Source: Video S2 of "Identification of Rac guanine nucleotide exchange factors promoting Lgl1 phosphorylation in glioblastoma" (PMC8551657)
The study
The authors use CRISPR/Cas9 to knock out PREX1, a PI 3-kinase pathway-responsive activator of the GTPase Rac, in glioblastoma cells isolated from patients. They test what PREX1 does in phosphorylation of the polarity protein Lgl1, in cell motility and in differentiation state.

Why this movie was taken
It is part of a set of live recordings comparing parental PriGO8A cells (Video S1) with separate PREX1-knockout populations made from them. This one shows knockout clone 4 (8A/clone 4), cultured on laminin in a dish. It is a single panel of label-free phase contrast, with no fluorescent marker, taken with a 10x objective at 37 °C. The methods give one image every 10 min for 90 min in total, but the file seems to hold about 16 distinct images, so the exact duration is unsure. No clock or scale bar is visible in the frames supplied.

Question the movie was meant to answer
What shape do glioblastoma cells lacking PREX1 have, how do their edges and extensions behave over time, and how much do the cells move?

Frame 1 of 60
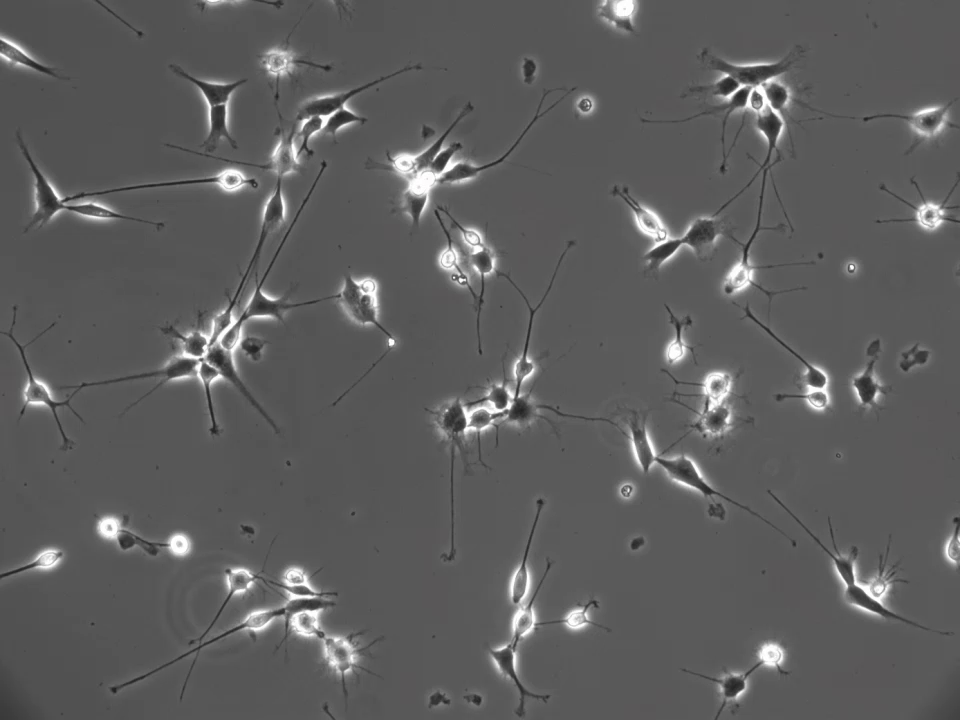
These are patient-derived glioblastoma cells on laminin, which they grip through integrins while actin pushes their edges outward and microtubules support their long extensions. In such cells, PI 3-kinase signalling normally recruits and activates PREX1, which loads Rac with GTP. Rac then drives branched actin assembly in broad, ruffling lamellipodia, and other work links this pathway to phosphorylation of Lgl1, a polarity protein. Clone 4 lacks PREX1, so the recording asks what shape and movement remain when this route to Rac is missing, though other Rac activators may still work.

At the start, most cells have small, compact bodies and one to several slender processes, many of them several body lengths long and some branched, giving a neuron- or glial-progenitor-like outline. Protrusion seems concentrated at the process tips, several of which end in small splayed feet resembling growth cones, while a few cells bristle with fine spikes. Broad lamellae are scarce, with modest fans on some cells. Many cells sit in clusters joined by processes. The rounded, phase-bright cells are thicker and probably weakly attached, entering division or dying; one frame cannot separate these. Nor can it show whether the processes are growing, or whether PREX1 loss caused this form, which needs the parental movie.

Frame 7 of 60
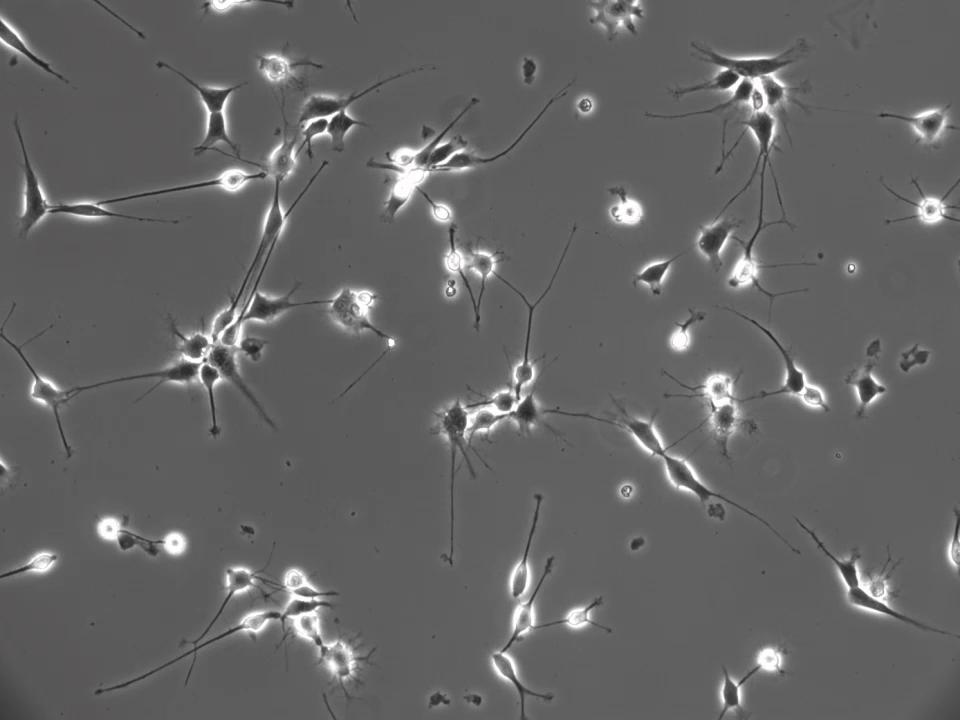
Without PREX1, these cells still remodel and move, but unevenly: over these ten minutes many bodies and long process shafts hold their place while tips and a few small cells change quickly. Near the upper right, three touching cells have come apart. One has drawn in its paired processes and rounded up, and another now stands alone as a small spindle, so contacts and adhesions have let go, probably with help from actomyosin contraction. A small phase-bright cell below the upper central cluster has shifted nearly two body lengths toward that cluster, along the direction its process already pointed, with a thin process now linking the two, which suggests the body is being pulled along it.

Tips both grow and retract. Two cells joined at a narrow waist lengthen their outer arms, a neighbour's leading tip advances while its body barely moves, and another cell loses its forked end. Microtubules probably stabilise the shafts while actin drives the tips. No broad lamella appears, so this movement is mostly process-led, perhaps using remaining Rac or Cdc42 activity.

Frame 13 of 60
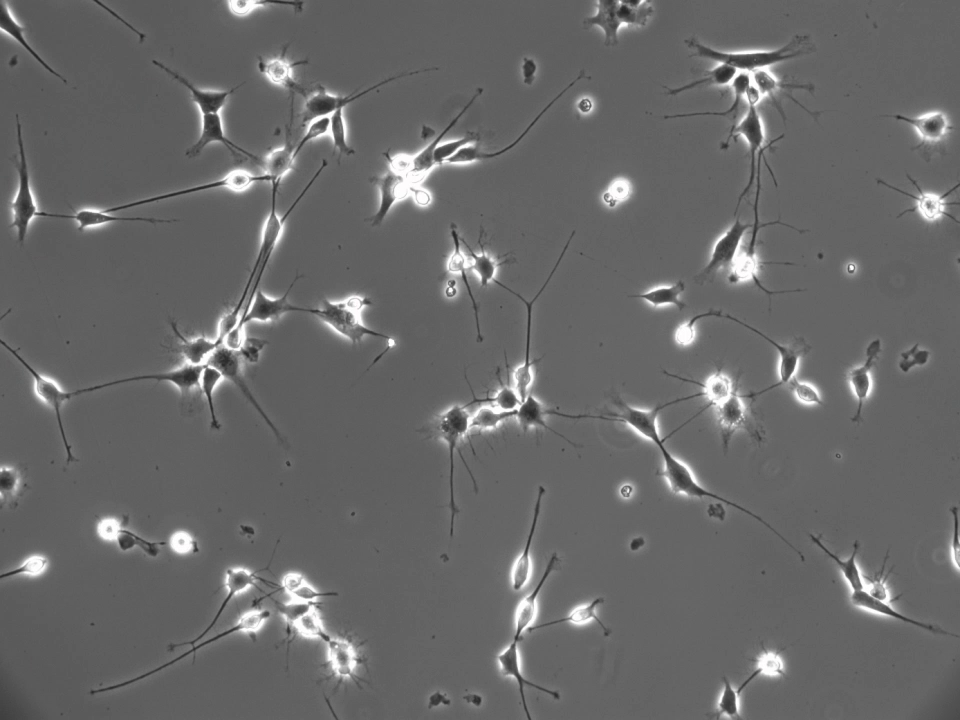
The PREX1-null cells keep trading one process for another, and several bodies follow the process they keep. The small bright cell linked to the upper central cluster has now drawn up against it as its tether shortened, which strengthens the idea of a body being pulled along its own process, probably by actomyosin contraction. The cell with the long curved process has moved its body toward that process, whose tip now reaches a rounded neighbour, and its link to the companion behind it has thinned.

Elsewhere, retraction dominates: a small cell below the upper central cluster loses one of its paired processes, a long trailing process shortens, and a rounded cell withdraws its forked arm. Other cells do the reverse, as the spiky cell at the top edge flattens and a compact one becomes a spindle, so rounding can be reversible and adhesion to laminin persists. Spreading stays narrow, possibly through residual Rac activity.

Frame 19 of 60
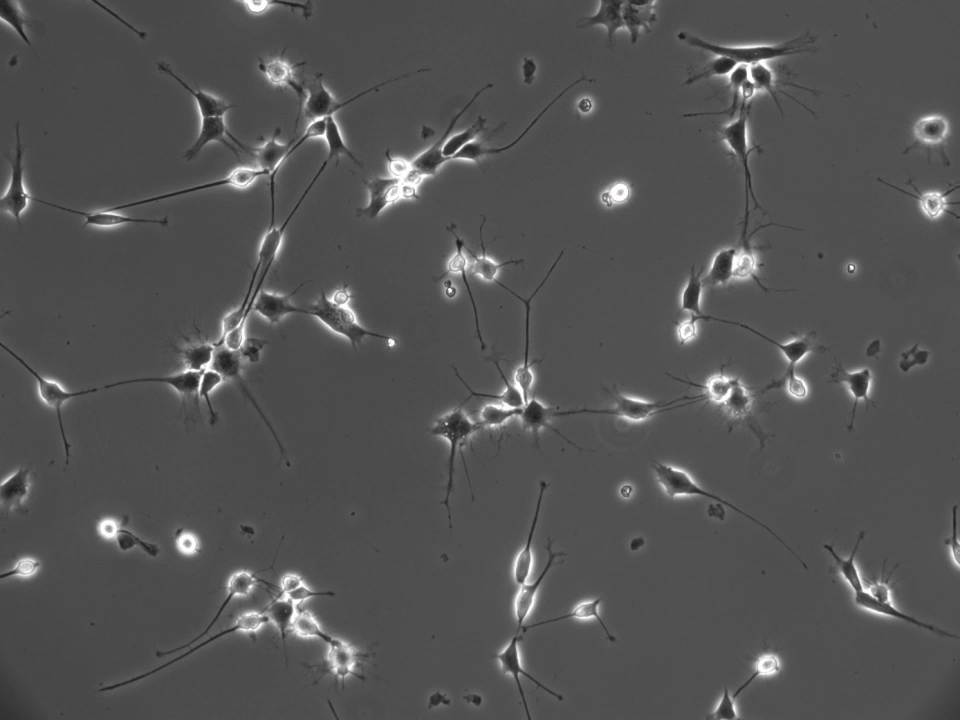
The PREX1-null cells are breaking some contacts and making others, which suggests adhesion and tension decide where bodies go. The two joined cells right of the central cluster have separated: one is now a spindle strung between that cluster and the bright spiky pair, while the other has pulled back, its freed end fringed with short protrusions and its opposite long process kept. Probably actomyosin pulling outdid their junction. On the left, the long process joining the left-hand cluster to its outlying neighbour has just failed, its two ends still facing each other across a narrow gap.

Above the separated cells, the small forked cell has given up its pointed process, turned and joined the rounded neighbour, so a tapered process need not predict direction. The formerly curved process ending there is now nearly straight, as expected under tension, and its owner still contacts its companion, so the thinning link did not part.

At the right edge, one cell has lost its sideward process and sits as a broader ring with a few short spikes, while a bright cell in the upper-left cluster has flattened.

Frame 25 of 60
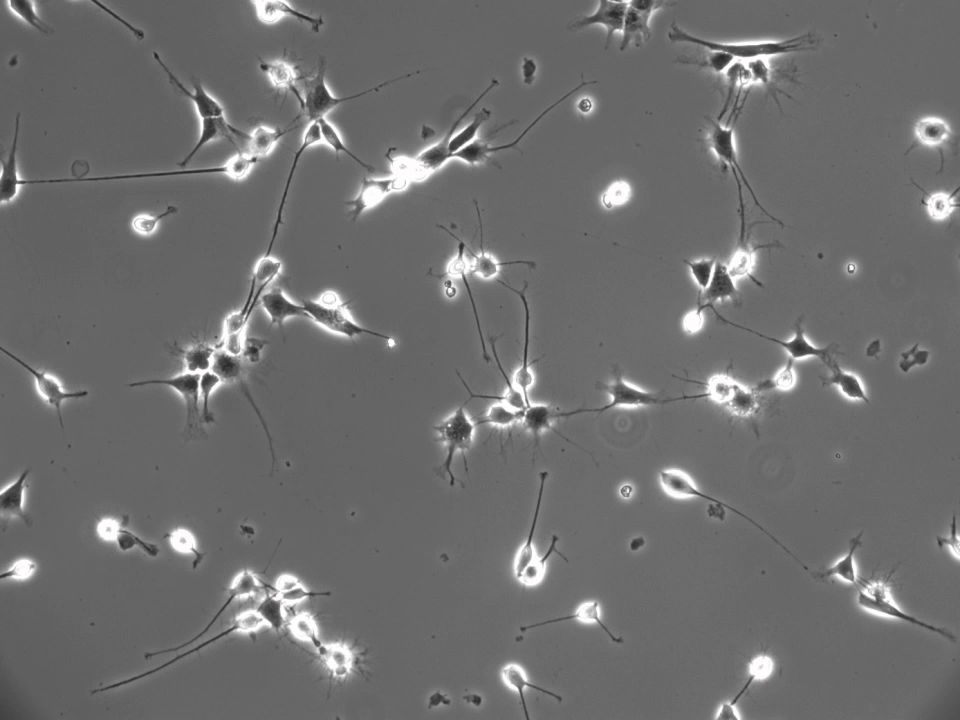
The PREX1-null cells are shedding contacts and gathering onto the attachments they keep, so release of old adhesions, as much as protrusion, governs their movement. On the left, the spindle under the long process has lost its rear extension, rounded up and advanced toward its small splayed foot, as expected if contraction pulls the body toward an anchored tip. The process above now runs straight to the edge cell, probably under tension.

Other chains open too: the free ends of the process that linked the left-hand cluster to its neighbour recoil far apart, as expected of a process released under tension, and the lower-centre chain splits, one body rounding against the cell above and another below. Of two cables joining the upper and lower left-hand clusters, one remains. Above the central cluster, a Y-shaped process keeps only the branch reaching a neighbour.

New contacts still form: near the right edge, the compact cell and the owner of the straightened process meet through frayed tips and become linked, and a cell to their left shifts its body against an adjacent one. The whole image is brighter, so brightness alone is weak evidence of rounding.

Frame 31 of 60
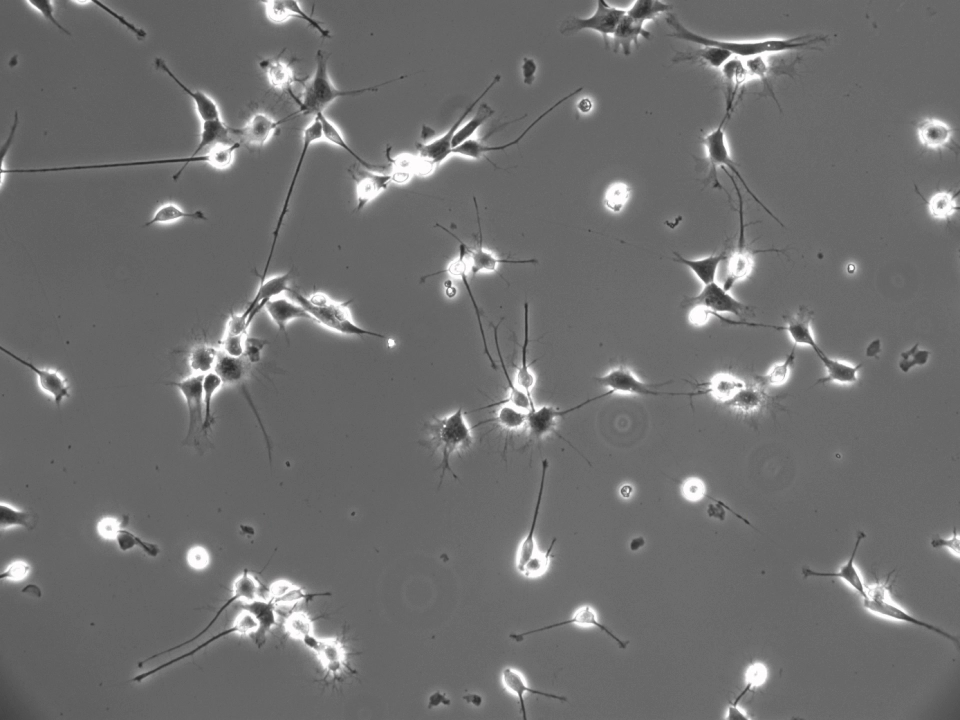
The PREX1-null cells lose long connections and turn to new attachments, showing that even an established process is provisional. Below the central spindle chain, the teardrop-shaped cell has rounded up and its long process no longer reaches the lower-right pair, leaving a shorter, thin remnant. Meanwhile a cell of that pair has sent a splayed foot toward the vacated space. Tip adhesion probably failed and the process was reeled in, though a break is also possible. The Y-shaped process has now dropped its retained branch too, leaving a straight, free-ended stalk on the central cluster.

Rounding and spreading run side by side: a small footed cell at lower left becomes a smooth sphere, while the isolated cell under the left-hand cable flattens into a two-ended spindle and a ring-shaped cell stretches across to its neighbours. The bright cell on that taut cable has moved along it, supporting traction. Spreading without PREX1 therefore persists, but as narrow extensions, with few broad lamellae.

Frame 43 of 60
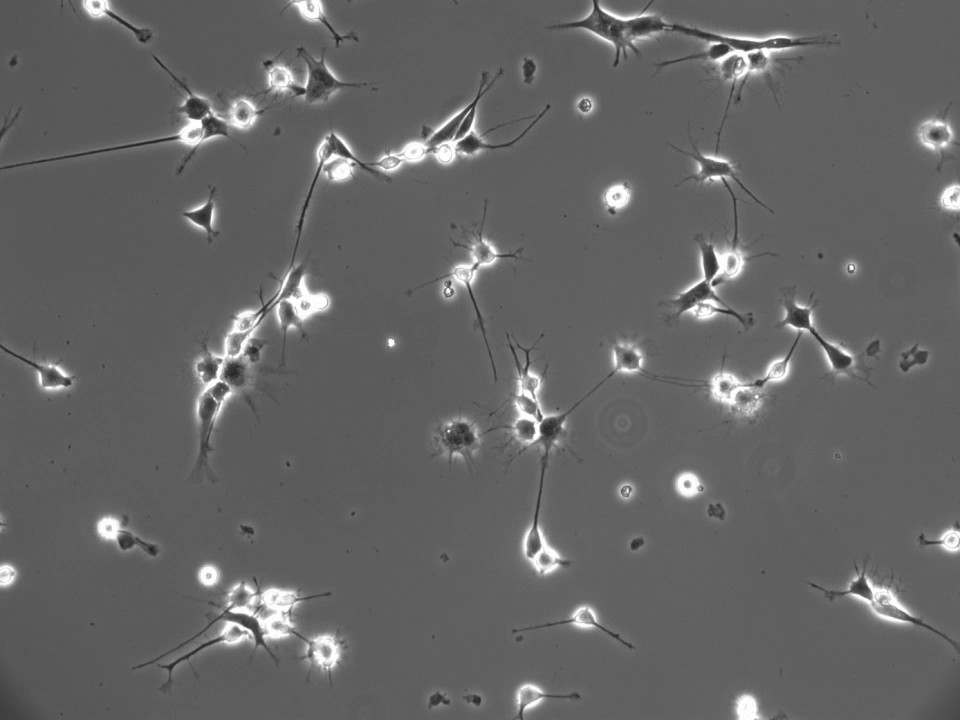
The PREX1-null cells are exchanging long-range links for local ones, and bodies travel along processes that stay attached. Right of the left-hand cluster, the outstretched cells give up their leading tip, which leaves a thin retraction fibre, and then collapse into bright rounded bodies against the cluster. Tip release followed by body collapse fits actomyosin tension outlasting adhesion. Above, a bright cell leaves its chain and slides along a neighbour's process to the apex cell, more than a body length in all, while its companions space out like beads. The apex cell parts from the stellate cell above it. At the right, the long straightened link between the rounded cell and its partner is lost, and the rounded cell keeps a shorter process ending in a splayed foot.

Outgrowth continues too. The long-process cell below the central cluster reaches it and makes contact, and the small isolated spindle spreads into a flat, three-pointed cell. The bare stalk on the cluster shortens but sprouts several branches, so losing branches did not end its protrusive activity. Tip and branch actin assembly therefore persists without PREX1, probably through other Rac activators or Cdc42.

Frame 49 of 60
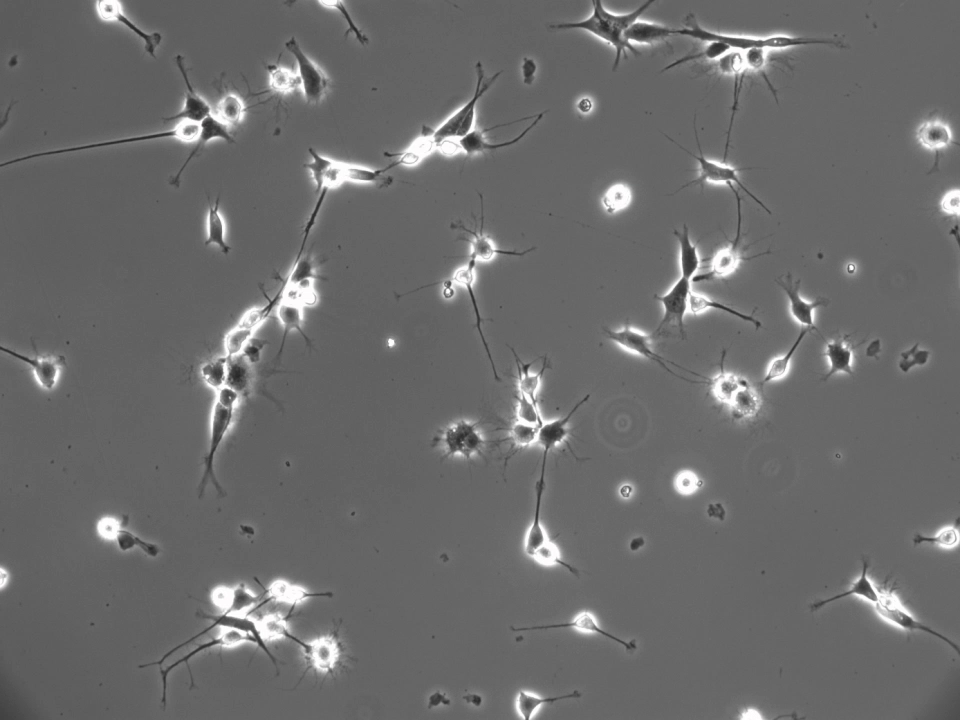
The PREX1-null cells are releasing or thinning tension-bearing links and repolarising on the attachments left behind. The rounded cell right of the central cluster has lost its connection to it, leaving a free stub on the cluster. Its body has flattened into a spindle that keeps its thin processes to the bright pair, which fits adhesion or junction failure under load. Farther right, a dark spindle has become a compact, spiky cell, its thick link to its partner reduced to a fine thread. Contact there is strained or drained of cytoplasm but not broken.

Multipolar shapes also simplify. The three-pointed cell has narrowed to a spindle and shifted, and the stellate cell has withdrawn its arms, so that spreading was transient. At the apex, a cell has thickened along the process it already sent past the beaded chain, whose splayed foot has kept its place, as expected if the body follows an anchored tip. The left-hand cluster's tail sharpens into a longer forked tip. Residual Rac or Cdc42 activity probably still builds these tips. The order of release and shape change is unresolved here.

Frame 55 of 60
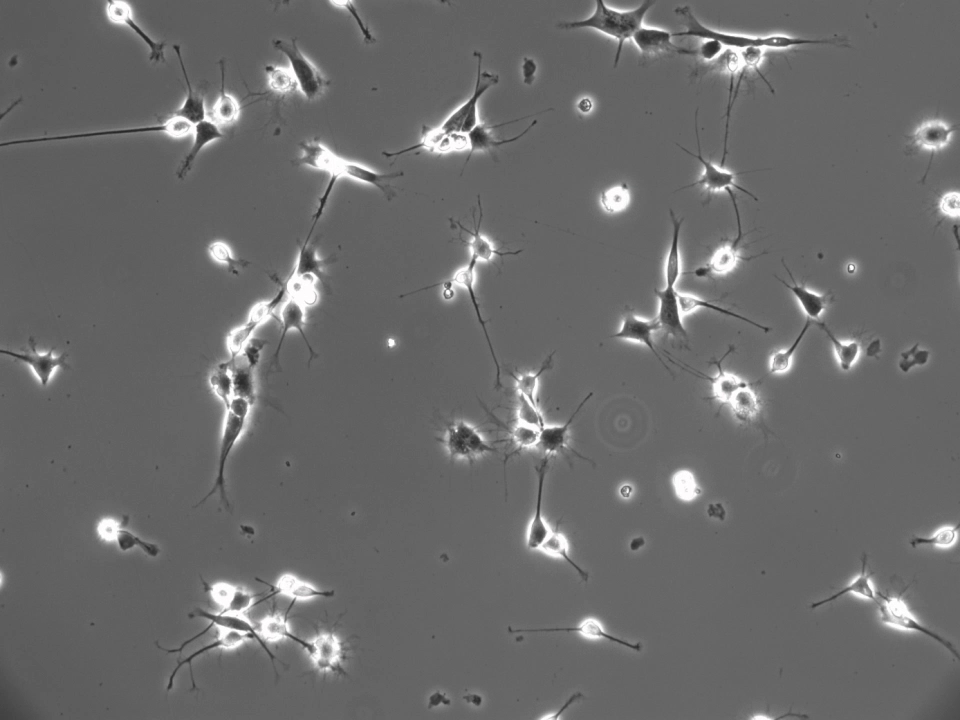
The PREX1-null cells can thicken a link again after it has thinned, so a weakened contact is not always a lost one. The compact, spiky cell at far right has become a smooth triangle, and the fine thread to its partner is once more a distinct process. Its compaction was therefore not a permanent collapse: either cell may have grown along the thread, or cytoplasm may have flowed back into it, and label-free images cannot tell these apart.

Tension still ends other contacts. The beaded chain has parted from the apex cell, and its bright bodies have bunched against their cluster, leaving a free-ended process, as expected if contraction recoils once the junction fails. The small isolated spindle has lost its upper processes and rounded up beside its remaining foot.

The spindle tethered to the bright pair has moved to touch the lower cell of the joined pair above it, while the upper one has stretched into a long spindle and drawn away from its rounded neighbour, which now reaches it only by a short foot and a fine thread. An isolated round cell is now bilobed, through division or blebbing.

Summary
In these PREX1-null cells on laminin, integrin grip, growth at process tips and (probably) actomyosin tension compete. Where adhesion holds, bodies are drawn along processes; where it fails, processes recoil and cells round up. The file holds ten distinct images, each shown for six frames, so at one image every 10 min it spans 0–90 min, as the methods state.

At frame 1, compact bodies carried long, often branched processes. By frame 13 (20 min), touching cells had separated and one body had drawn up to a cluster along its tether. From frame 19 to 25 (30–40 min), links within chains parted and recoiled while one new link formed. By frame 31 (50 min), a teardrop-shaped cell had lost its long process and rounded up, while others flattened. By frame 43 (70 min), bodies had moved along neighbours' processes, and a bare stalk had sprouted branches. By frame 55 (90 min), a link thinned to a thread had thickened again and the left-hand clusters were more compact. Total process length relative to cell-body area fell by roughly a third to a half, so retraction outpaced outgrowth. Protrusion and adhesion nevertheless persist without PREX1, perhaps through other Rac activators or Cdc42.

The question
The movie answers shape and edge behaviour clearly, but movement only partly. PREX1-null cells are mostly bipolar or multipolar, with slender processes, small splayed feet or spikes and few broad lamellae. Relative to cell-body area, they carry about two to five times the process length of the parental cells in Video S1, and knockout clone 6 (Video S3) looks alike, which supports an effect of PREX1 loss over a quirk of one clone. Rescue cells still need the same comparison. Their processes extend, branch, retract and detach, and cells switch between rounded and spread forms (frames 13–55).

Movement is uneven: a bright rounded cell at lower left does not shift in 90 min, while the small isolated spindle travels about three body lengths between frames 25 and 55 (50 min). Without a scale bar, speed is known only in body lengths. The cell footprint changes between images about as much as in the parental movie, but this mixes shape change with travel and does not test motility. Knockdown of PREX1 slowed these parental cells in earlier tracking (PMC5352422).

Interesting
First, several bodies move along an existing process, their own or a neighbour's (frames 1–13 and 31–43). This resembles migrating neurons, in which blocking myosin II slows the nucleus (PMC4289176), and could mean that contraction moves the body toward an anchored tip. I am fairly confident of the movement, less of the mechanism. Nuclear and myosin reporters, with blebbistatin or laser cutting of processes, would test it.

Second, the Y-shaped process loses its branches by frame 31, then its shortened stalk sprouts new ones by frame 43. Stable microtubules may preserve a site for regrowth. I am moderately confident that it is the same process. Imaging tubulin with Rac and Cdc42 activity sensors, plus inhibitors, would test this.

Third, the teardrop-shaped cell withdraws its long process and rounds up by frame 31, stays round for about 30 min and is bilobed at frame 55. Process-bearing cells may dismantle processes to divide, but blebbing or death could look similar in this single last image, so confidence is low. Longer imaging with histone and caspase reporters would distinguish these.

